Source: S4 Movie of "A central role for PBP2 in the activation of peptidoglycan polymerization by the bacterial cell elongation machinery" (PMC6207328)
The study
The authors examine how the Rod system, the machinery that builds cell wall during elongation of rod-shaped Escherichia coli, is regulated. Its parts include the glycan polymerase RodA, the crosslinking enzyme PBP2 and the actin-like protein MreB. They compare cells with normal PBP2 and cells with PBP2 carrying one amino acid change, L61R.

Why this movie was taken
It is the L61R half of a pair; the other film shows normal PBP2. Live E. coli make PBP2(L61R) fused to msfGFP (greyscale, bright where the fusion is) from an IPTG-inducible promoter. The caption says wild-type cells, but the text says the chromosomal PBP2 gene (pbpA) is deleted. Conventional TIRF lights only about 200 nm next to the coverslip, so mainly the near cell surface is seen. Single panel; minimal M9 medium, 30°C; stated as 1 frame per second for 1 min, continuous illumination (59 frames here). No clock or scale bar is printed.

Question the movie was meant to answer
How is the PBP2(L61R) fusion distributed at the cell surface, and does its signal change position over time, and if so how?

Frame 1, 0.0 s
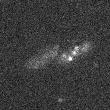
The fusion marks PBP2(L61R), the crosslinking enzyme of the Rod system, in the inner membrane facing the coverslip of two neighbouring E. coli rods. Normally RodA polymerises glycan strands and PBP2 crosslinks them into the existing wall, while curved MreB filaments orient the work around the cylinder so the rod elongates without widening. In other studies, active Rod complexes move around the circumference at tens of nanometres per second, driven by wall synthesis itself, while many other PBP2 molecules simply diffuse in the membrane. The film asks which behaviour the L61R protein shows. Because pbpA is deleted, the fusion should be the cells' only PBP2.

At the start, the two cells differ. One carries a dim, grainy signal spread along its length, as expected if most molecules are dispersed or diffusing fast enough to blur. The other has several compact bright foci along its mid-body over a weaker haze, so the protein is locally concentrated there. These foci could be PBP2 gathered in Rod complexes, or inactive clusters. The unequal brightness probably reflects differing expression, though closeness to the coverslip also matters in TIRF. One frame cannot show movement; sustained travel across a cell's width would favour active complexes.

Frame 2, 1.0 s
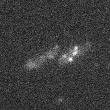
The foci in the brighter cell hold PBP2(L61R) in place: the three strong ones and the weaker one beside them reappear at essentially the same positions a second later. A freely diffusing inner-membrane protein would typically wander several hundred nanometres in that time, so these molecules are probably bound to something large, such as a Rod complex working on the wall, or are trapped in a cluster. The interval cannot separate those options, because a complex driven by synthesis at tens of nanometres per second would barely have moved.

The dispersed pool behaves differently. The haze at the brighter cell's far end has faded, while the dimmer cell's signal has gathered into faint patches near its two ends. Such reshuffling within a second fits unbound PBP2(L61R) diffusing through the membrane, though at this low signal noise could account for part of it. The fusion therefore seems to occupy at least two states, one confined and one mobile.

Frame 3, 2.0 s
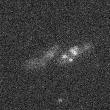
The confined PBP2(L61R) keeps its place while the amount of signal at each site changes. In the brighter cell, two foci stay put to within the localisation error, but the one at the cell's edge dims and its formerly weaker neighbour brightens. The outermost of the three strong foci loses its compact shape, leaving a broader patch around the focus next to it. Bleaching of a few msfGFP molecules, or their release, could explain the dimming. The brightening may mean that molecules joined the site or diffused past during the exposure, though noise could contribute. None of the foci has clearly travelled across the cell, and two seconds is too short to expect much synthesis-driven movement.

In the dimmer cell, the patch at the far end has dispersed, whereas the one toward the neighbour is as bright as before, and a little haze has returned at the brighter cell's far end. The lost patch was therefore no lasting assembly and fits a diffusing pool; the other may be briefly held, although fluctuations this faint are close to the noise.

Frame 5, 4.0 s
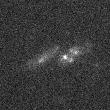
PBP2(L61R) at the site nearest the dimmer cell sharpens into the brightest focus and is probably moving. Its centre has shifted toward the opposite edge in every frame since the start, by nearly a fifth of the cell's visible width in four seconds. A freely diffusing protein would jump back and forth, so small steps in one direction suggest a bound complex carried around the circumference by wall synthesis. The focus across from it dims as it creeps the same way, out toward its own edge. Because both shift in one direction, slight movement of the cell could account for part of this, and four seconds is short. Farther along, the patch fades around a focus that shifts only slightly.

In the dimmer cell, a patch gathers partway along the body and is still there, more compact, a second later. Unlike the earlier transient patches, it could be PBP2(L61R) newly captured by a complex, though two frames are weak evidence. The rest of that cell's signal stays diffuse, consistent with a mobile pool.

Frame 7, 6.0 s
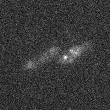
PBP2(L61R) at the strongest site in the brighter cell remains bound: the focus nearest the dimmer cell keeps its strength from 4 to 6 s and advances only slightly, within the error, so its earlier drift across the width has slowed or is hidden by noise. The focus across the cell from it, which had reached the edge, fades into haze by 6 s. A complex curving out of the TIRF layer would look like this, but so would bleaching or release. Farther along, on the side away from that edge, a focus tightens at 5 s and remains at 6 s beside a weaker one nearer the middle. No track leads into it, so capture from the diffusing pool is likely there.

In the dimmer cell, the patch I suggested might be newly captured protein is gone by 5 s, and broad, faint signal lies near both ends at 6 s. That weakens the capture idea: this pool is probably mostly diffusing, with only brief pauses at best.

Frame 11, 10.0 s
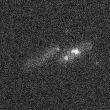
PBP2(L61R) at the site nearest the dimmer cell travels slowly across the brighter cell. Its focus has reached the cell's midline by 10 s, about 30% of the visible width from where it started, with the steps mostly in one direction. If the compact foci are diffraction-limited spots of about 0.2 µm, that is roughly 20 nm/s, within the range reported for Rod complexes in other work (PMC7089770). Wall synthesis therefore probably drives it. The focus broadens by 9 s and is weaker at 10 s, so molecules may also be bleaching or leaving. The focus that had reached the edge is lost by 8 s.

Farther along the same cell, two weak foci on either side of the midline give way to a much brighter, elongated spot at 10 s. So abrupt a gain suggests protein captured from the diffusing pool at two unresolved sites, although chance crowding could look the same.

In the dimmer cell, the signal fades by 10 s, through redistribution or bleaching. A faint focus persists from 9 to 10 s at the end facing its neighbour, possibly a brief capture.

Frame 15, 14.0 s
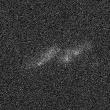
PBP2(L61R) nearest the dimmer cell keeps moving in one direction, while the site farther along stays put. The first focus passes the brighter cell's midline and by 14 s has crossed about 40% of the visible width since the start, which makes a synthesis-driven complex likely there. The elongated spot seen at 10 s resolves into two neighbouring foci by 12 s and remains through 13 s, favouring captured protein at two sites over the chance crowding I had allowed for.

Much of the concentrated signal then drops between 13 and 14 s, and the brighter cell loses over a quarter of its total. Release into the membrane or bleaching could explain the loss, but both sites weakening together is suspicious: a slight focus shift would also blur compact foci, so whether the signal returns matters. The remnant of the moving focus at 14 s lies where its track predicts.

The dimmer cell largely keeps its overall signal, arguing against a general drop in illumination. Its patches rearrange each second, consistent with a mostly diffusing pool. A faint focus reappears at its end facing the neighbour at 13 s, then is lost.

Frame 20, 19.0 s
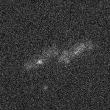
PBP2(L61R) regains a tight focus at the farther site in the brighter cell, so the weakening at 14 s was not permanent loss. That focus barely moves from 15 to 18 s, long enough for a complex at Rod speed to shift perceptibly, so this protein looks held or repeatedly captured; it spreads into a weak streak along the axis at 19 s. The focus nearest the dimmer cell, now faint, continues toward the opposite edge, as a complex about to curve out of the TIRF layer would. Another faint focus appears at the edge the first one came from, and a weak one near the far end, both possibly complexes entering view. One site sharpening without the other makes a shared focus shift less likely.

In the dimmer cell, mid-body signal thins by 18 s while a focus in the far half becomes bright and compact by 19 s. Weak spots near it at 14, 16 and 18 s lie progressively farther from the cell's edge, so they may be one complex moving inward and gaining PBP2, though the early spots are close to noise.

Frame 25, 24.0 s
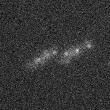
PBP2(L61R) foci now travel across both cells in opposite directions, which stage drift cannot produce. In the brighter cell, the focus that entered at one edge near the neighbour moves inward and strengthens through 24 s. The far-end focus moves the opposite way, covering nearly a fifth of the width since 19 s, and the mid-body focus, fixed until 18 s, has begun to shift in that direction too. These small one-way steps, about 20 nm/s, fit Rod complexes driven around the circumference by wall synthesis on independent paths. The change at mid-body suggests that PBP2 held in place can start moving. The return of foci also means bleaching alone cannot explain the earlier losses.

In the dimmer cell, the bright focus dims after 20 s but is not lost: a weaker spot keeps shifting by similar steps, crossing the midline by 24 s, about a quarter of the width from its position at 19 s. Molecules have probably left or bleached while the complex moved on. A focus at the end facing the neighbour is seen from 21 s and strengthens at 23 and 24 s, probably newly bound protein.

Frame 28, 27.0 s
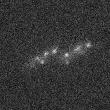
PBP2(L61R) is now bound at several sites in the dimmer cell too, so my reading of that cell as mostly a diffusing pool understated its capacity to hold the protein. Four foci stand out by 27 s, with less haze between them. The one followed through the far half has moved on almost to the cell's edge. The one at the end facing the neighbour shifts the same way. Two more, near opposite edges, appear by 25–26 s and are the right kind of signal for complexes just entering the TIRF layer.

In the brighter cell, the focus nearest the neighbour continues inward by roughly a tenth of the width since 24 s. The far-end and mid-body foci shift about as far in the opposite direction, so several complexes are probably moving at once, each with its own heading. The far-end focus also brightens strongly at 26 s, then weakens without any break in its motion, so molecules join and leave or bleach while the complex runs. The mid-body focus loosens into an axial streak, suggesting partial release or nearby unresolved sites.

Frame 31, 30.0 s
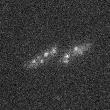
PBP2(L61R) now travels in opposite directions at several sites within each cell. In the brighter cell, the focus nearest the neighbour advances about another seventh of the width, and the weaker focus from the opposite edge moves as far toward it, so the pair ends closer together. Opposed shifts cannot come from stage drift, and they have continued at about 20–25 nm/s, as expected of Rod complexes running both ways around the circumference. The mid-body streak tightens into a focus that keeps heading toward one edge. The far-end focus creeps on, then is lost into haze by 30 s near the midline, where curving out of view cannot explain it, so its protein was released or bleached.

In the dimmer cell, the two foci that appeared near opposite edges also begin to converge, by about a tenth of the width for one and less for the other. The end focus sharpens at 28 s and loosens by 30 s. A new focus in the far half at 30 s appears away from the edges, so it is probably fresh capture rather than a complex entering view.

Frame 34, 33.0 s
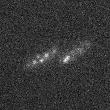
PBP2(L61R) in the brighter cell looks increasingly like part of moving Rod complexes. The pair of foci nearest the neighbour continues to converge: each shifts farther across the width from opposite sides until, by 33 s, they merge into one bright spot stretched along the cell's axis. That is the geometry expected if two complexes running in opposite directions around the circumference draw level on adjacent tracks. The stronger focus has kept its direction for some 15 seconds, which diffusion would not produce; if these are complexes, the pair should separate again on the far sides. The mid-body focus moves out toward one edge and fades by 33 s, probably curving out of the TIRF layer, though release or bleaching could contribute.

The dimmer cell behaves similarly. Its two central foci move toward each other from opposite sides, and the far-half focus, new at 30 s, shifts across the width as well, so that capture led to movement. The first focus I followed there lingers faintly near the edge it was approaching, and the end focus fades in place.

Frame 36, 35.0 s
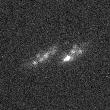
PBP2(L61R) in the two foci nearest the neighbour is now level across the brighter cell: the merged spot brightens at 34 s and by 35 s is more compact and the strongest signal there. Overlap alone would add the light of two complexes, but each focus is also brighter than before, so more PBP2 has probably joined them. They lie within a small fraction of the width of each other, so these two seconds show the meeting but not yet the parting.

Mid-body in the same cell, a focus appears at 34 s without an approaching track and holds its place to 35 s, which looks like new capture. A weaker one farther along tightens; it lies nearer the midline than the faint focus seen there at 30 s, so it may be another moving complex.

In the dimmer cell, the two central foci and the far-half one have come nearly into line along the axis from different sides, which is why they look like a streak by 35 s. They remain separate and bound, so release need not be invoked. The focus at the end facing the neighbour returns at 34 s and loosens again.

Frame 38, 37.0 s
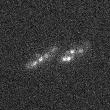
PBP2(L61R) in the brighter cell now shows two complexes that have passed each other. The merged spot resolves into two foci at 36 s, and by 37 s they are offset across the width by nearly a fifth of it, with their sides exchanged: each lies beyond the other on the side toward which it was heading. Fixed sites changing in brightness would not carry each focus steadily through the other's position, so crossing of oppositely moving, synthesis-driven complexes is now the best reading. The mid-body focus, present since 34 s, tightens nearly in place, so that capture was not merely momentary.

In the dimmer cell, the two central foci also draw nearly level across the width, one strengthening by 37 s while the other fades, and the far-half focus has moved past the midline. The focus at the end facing the neighbour is bright at 36 s, weaker at 37 s, and slightly closer to its edge each time, so it may be a complex moving out of view rather than a brief hold.

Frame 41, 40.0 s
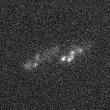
PBP2(L61R) at the paired sites in the brighter cell keeps separating as two passing complexes should. Both foci persist from 37 to 40 s, and the offset between them across the width roughly doubles, to about a third of it, while their spacing along the axis changes little. A new focus appears beside one of them at 39 s and strengthens by 40 s, making the streak, but the two are separate enough not to explain the offset. The mid-body focus loosens at 38 s, returns in place at 39 s and stays near its site, so bound PBP2 can also be stationary.

The dimmer cell's concentrated protein falls by about a quarter. Its central foci are lost by 39 s near the midline, so release or bleaching is likelier than curving out of view. The focus at the end facing the neighbour, by contrast, is last seen at 38 s close to its edge, as expected of a complex leaving the TIRF layer. The far-half focus keeps moving toward its edge through 40 s. The neighbour stays bright, arguing against a general illumination drop.

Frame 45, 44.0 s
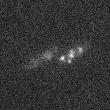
PBP2(L61R) in the brighter cell moves as several Rod complexes would. The paired foci nearest the neighbour keep separating across the width from 40 to 44 s, from about a third to over half of it, while their spacing along the axis hardly changes. Each advances at roughly 20–25 nm/s, assuming compact foci of about 0.2 µm, which fits synthesis-driven circumferential travel. The focus nearing the cell's edge is weaker than at 40 s, perhaps because it is curving out of the TIRF layer, though bleaching is also possible.

The new focus beside them travels too, covering nearly a fifth of the width and blending at 43 s with the stationary mid-body focus before partly resolving again at 44 s. The farther focus weakens at 43 s and recovers at 44 s slightly nearer the midline, so it continues its slow shift rather than being recaptured at a fixed place.

In the dimmer cell, the far-half focus tightens at 41 s, keeps moving toward its edge and is lost by 44 s, as a complex leaving view would be. Protein then gathers in a loose patch nearer its neighbour, probably still mobile or only weakly held.

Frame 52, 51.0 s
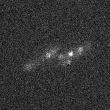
PBP2(L61R) in the brighter cell shows both sustained travel and stalling. The focus nearest the neighbour keeps shifting across the width toward its edge from 44 to 51 s while fading to a faint patch, as expected of a Rod complex curving out of the TIRF layer. Its former partner flickers near the opposite edge but barely moves for seven seconds. Foreshortening on the curved wall could hide slow travel, yet a complex at the earlier rate should probably have left view, so it may have stalled, or protein may be recaptured at a fixed site there.

At mid-body, the stationary focus is lost after 45 s, leaving the travelling one as a single bright, compact spot. It crosses the midline by 48 s and moves on, though more slowly after 49 s. The farther focus advances until about 47 s, then stays put, another possible stall.

In the dimmer cell, the loose patch thins by 45 s. A focus emerges there on one side of the midline at 46–47 s, is bright at 48 s and reaches the midline by 51 s, in steps like those of the other moving foci, so captured protein has probably joined a working complex.

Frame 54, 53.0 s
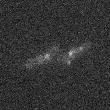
PBP2(L61R) partly returns to the mobile pool in both cells, while moving and stationary foci still hold some of it. In the brighter cell, the mid-body focus dims by 52 s and stretches toward the farther focus at 53 s, with more haze between them; some molecules have probably been released or bleached. Its brightest point still lies a little farther along its path across the width, so the complex itself is probably intact. The patch nearest the neighbour fades into haze, which fits the first of the passing complexes leaving the TIRF layer, though release would look the same. Its former partner remains near the opposite edge and stays put, consistent with a stalled complex or fixed capture site there.

In the dimmer cell, the moving focus weakens into an axial streak at 52 s, then is clearer at 53 s just past the midline, where its earlier motion would have carried it. One complex that briefly lost contrast is therefore likelier than release and recapture at the old site, though chance crowding could produce this single return.

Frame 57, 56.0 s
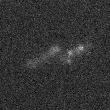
PBP2(L61R) stays at three sites in the brighter cell while the amount at each changes. The mid-body focus is compact at 54 s and weakens by 56 s as it shifts about a tenth of the width farther along its path, so it is still probably a moving complex losing or bleaching molecules. The farther focus brightens from 55 s without moving and becomes the strongest. No signal visibly travels between them, so the gain is probably local capture from the diffusing pool. The former passing partner blurs at 54–55 s and is still near the opposite edge at 56 s, about a tenth of the width inside its outermost position, which may be noise or the start of movement back.

In the dimmer cell, the moving focus loses its compact shape by 54 s, so its protein was largely released or bleached. Protein instead gathers at the end facing the neighbour, compact at 55 s and broader at 56 s, while mid-body signal thins. Redistribution over about a third of the cell's length in two seconds is far too fast for a Rod complex and fits diffusion with brief holding.

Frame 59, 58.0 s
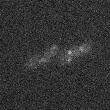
PBP2(L61R) ends the film both bound in foci and mobile between them. In the brighter cell, the mid-body focus is compact and a little farther along the path it has followed since 39 s, having crossed about half the visible width. The former passing partner shifts inward to 58 s, roughly a fifth of the width since 52 s and opposite to the mid-body focus, so cell drift is not the cause. Either a stalled complex has reversed, or another has entered at that edge. The farther focus weakens while haze spreads toward the far end, so much of that protein was probably held only briefly, although bleaching may contribute.

In the dimmer cell, the gathering at the end facing the neighbour disperses by 57 s, and a loose mid-body patch with a faint end focus forms by 58 s, again too fast for Rod travel.

Over the minute, slow circumferential motion is well supported: about a dozen foci in the two cells crossed part of the width in one direction or the other, alongside stationary foci and a diffusing pool. Whether L61R shifts this balance needs comparison with normal PBP2.

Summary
The Rod system elongates E. coli by inserting new wall around the cylinder: RodA polymerises glycan, PBP2 crosslinks it, and MreB orients the work. Over the minute, PBP2(L61R) appears as a dispersed pool that reshuffles within a second and as compact foci, most of which creep across the cell's width while a few stay put.

In the brighter cell, the focus nearest the neighbour crosses from one side toward the opposite edge over about 20 s. Two foci then converge from opposite edges, draw level at 34–36 s and separate on exchanged sides, while far-end and mid-body foci travel at other times. The dimmer cell is mostly diffuse at first. One focus crosses it from about 14 to 37 s, several move in both directions from about 25 to 43 s, and another from 46 to 53 s. Signal within foci rises and falls, and some disappear near the midline, so capture, release and bleaching also contribute.

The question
The movie answers this well for two cells. PBP2(L61R) is patchy, with foci along the cell bodies over a diffuse signal. Its signal changes position in two ways: haze and faint patches rearrange within a second or two (0–10 s, 54–58 s), and about a dozen foci move slowly across the width, in both directions. Their steps are small and one-way, about 2–4% of the visible width per second, or roughly 15–25 nm/s if the compact foci are spots of about 0.2 µm. That fits circumferential motion driven by wall synthesis, though the film does not test the cause. A few foci are stationary for 5–12 s (15–18 s, 34–45 s and from 46 s in the brighter cell). In the companion film of normal PBP2, also two cells, foci cross the width at similar rates, so motion itself is not peculiar to L61R. Tracking in another study found about twice as many bound L61R molecules as normal PBP2, with a smaller share of them moving persistently (PMC7089770); two cells cannot test either point.

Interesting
First, neighbouring foci run in opposite directions and pass without stopping (27–44 s in the brighter cell; 25–37 s, converging, in the dimmer one), so complexes seem to work independently on adjacent tracks. Confidence is high for the opposed motion, moderate that each focus is one complex. Tracking alongside labelled MreB, with mecillinam to inhibit PBP2, would test whether synthesis drives it if L61R remains sensitive.

Second, foci brighten and dim while keeping their course (far end at 26 s; dimmer cell at 20–24 s and 52–53 s). Complexes may exchange PBP2 as they run, although bleaching explains losses. In other work bound PBP2 lasted at least about 30 s on average, and its binding did not depend on MreB (PMC7089770). Confidence is moderate; sparse single-molecule labelling would give dwell times.

Third, some foci switch between resting and moving: the mid-body focus is fixed at 15–18 s and then appears to travel, and the passing partner stalls near an edge at 44–52 s before signal there shifts back inward. Confidence is low, since a second complex could replace the first and wall curvature foreshortens motion near the edge. Cells held upright to view the whole circumference would distinguish these.

